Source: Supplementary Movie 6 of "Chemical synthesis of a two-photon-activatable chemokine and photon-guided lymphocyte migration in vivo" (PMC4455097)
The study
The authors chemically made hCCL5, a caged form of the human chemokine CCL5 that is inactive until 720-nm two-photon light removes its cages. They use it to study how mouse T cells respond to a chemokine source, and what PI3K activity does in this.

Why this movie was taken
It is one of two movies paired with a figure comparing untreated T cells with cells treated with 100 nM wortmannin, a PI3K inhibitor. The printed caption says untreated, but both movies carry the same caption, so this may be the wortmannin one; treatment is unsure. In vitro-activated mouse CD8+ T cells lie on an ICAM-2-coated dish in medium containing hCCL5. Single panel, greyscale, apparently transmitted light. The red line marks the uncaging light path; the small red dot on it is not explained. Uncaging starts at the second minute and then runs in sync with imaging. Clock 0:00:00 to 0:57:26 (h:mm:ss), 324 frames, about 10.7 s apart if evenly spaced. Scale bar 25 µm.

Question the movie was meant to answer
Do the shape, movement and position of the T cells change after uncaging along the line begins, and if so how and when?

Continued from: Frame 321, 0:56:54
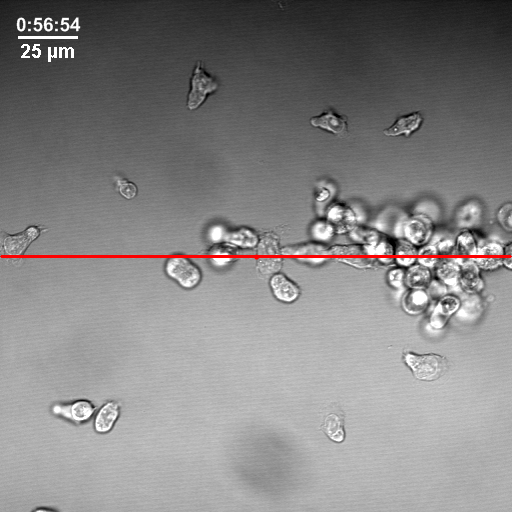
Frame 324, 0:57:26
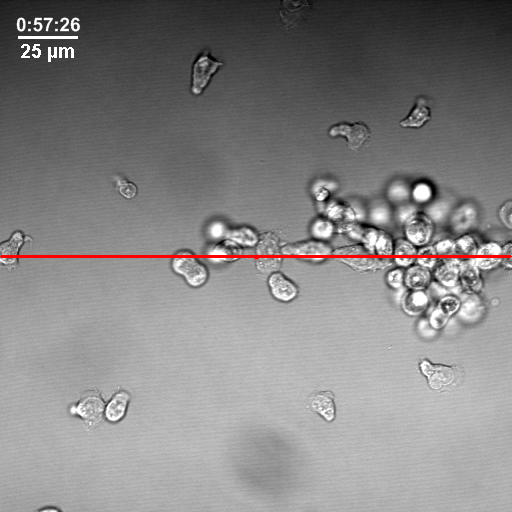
The line is still steering some T cells and failing to hold others as the movie ends, about 55 minutes into uncaging. One cell above the right-hand cluster bends a broad veil toward it from 57:16, uropod behind, coming about 5 µm nearer. The lower-right cell covers 9 µm more at about 17 µm/min. The upper-left leader's veil crosses the line as its body pulls in. At lower left, a compact cell spreads new veils after 57:05 and draws in its bright rear body. These fit continued CCL5 guidance, but the deserter and two cells above still move away.

The pinching cell below the line deepens its waist to a dumbbell, so cytokinesis is probably under way here too. Two blurred bodies swing about 10 µm out above the cluster by 57:16, then stop, as tethered cells off the ICAM-2 would.

Overall, after uncaging began many cells turned, flattened along the line and accumulated, but capture stayed selective and reversible. If PI3K was inhibited here, attraction did not strictly need it; the movie alone cannot say.

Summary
Activated CD8+ T cells crawl by pushing an actin-rich veil forward, gripping ICAM-2 through LFA-1 and pulling in a rear uropod. Before uncaging many were already polarised but shared no direction. About 20 s after uncaging began, a round, still cell beside the line became polarised, reaching the line by 2:51. A first cell lay stretched along the line by 3:01, and about six touched it by 7:18. Uncaged CCL5, probably acting through CCR5, is the likely cue.

Recruitment then extended outward: one cell about 80 µm away arrived by 20:38 at nearly 20 µm/min. Cells more than 25 µm away showed no average approach over the first 14 minutes, then about 4 µm/min from 14 to 29 minutes. Captured cells glided lengthwise, and many later rounded up or lost focus, forming a piled cluster by 34:51. In such piles, contacts with neighbours probably replace grip on ICAM-2.

Capture was never complete. Cells left from about 29 min or slightly earlier, one within about two minutes of arriving, and around 44:06 an approaching and a retreating cell passed each other. Cells were still steering inward at 57:26, so usable cues probably lasted throughout, while responsiveness differed between cells, perhaps through desensitisation.

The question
Yes: after uncaging began, cells turned, crawled toward the line, flattened along it and accumulated. The fastest response runs from 2:08 to 3:01; comparing 0:00:00 with 7:18, 20:38 and 34:51 shows accumulation most clearly, and 45:21 to 46:46 shows fronts facing the line and then arrival.

The movie answers whether, how and when only partly. The two-minute baseline is short, some early arrivals were already close, and there is no light-only or uncaged-area control, so CCL5 as the cause is inferred. The gradient itself is invisible, and cell contacts add to accumulation. Fluid flow may too: a floating speck drifted at about 22 µm/min near 30 min.

Treatment stays uncertain, but the companion movie of the same assay helps. Away from the line its cells are mostly round (about 60%, against 4-21% here), move at about 2-3 µm/min (here about 12-13 after the first 14 minutes), and gather on the line more slowly, though some still do. If one of the two had wortmannin, it is more likely the companion, making this probably the untreated movie. Cell batch could also differ, so this does not show what PI3K contributes.

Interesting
Some round cells are probably dividing. One in the left group, held by a neighbour's stalk, elongated from 49:27, pinched and was two bodies by 52:17. A smooth round cell beside the line lengthened from about 54:46 and was dumbbell-shaped at 57:26. In other cells, mitosis weakens matrix grip and strengthens grip on neighbours (PMC10104879), so it could explain some poor responders. Confidence is moderate to high; a DNA or tubulin label would test it.

Opposite responses occurred in nearly the same place (44:06), and deserters crawled at full speed. This suggests cell-specific desensitisation or receptor levels rather than only a weak gradient. Confidence is moderate; tagged CCR5 or a calcium reporter, followed by fresh uncaging beside deserters, would test it.

The cluster grew lopsidedly: near 53 min, cells covered about two-thirds of the right half of the zone around the line but under a fifth of the left. The companion movie leans the same way, so a shared cause such as uneven uncaging or flow is likely. Cell-to-cell recruitment by CCL3 and CCL4 is known in cytotoxic T cells engaging target cells (PMC7669268), but no targets are mentioned here, so confidence in it is low. Reversing the scan direction, inert beads and CCR5 ligand blockade would separate these.

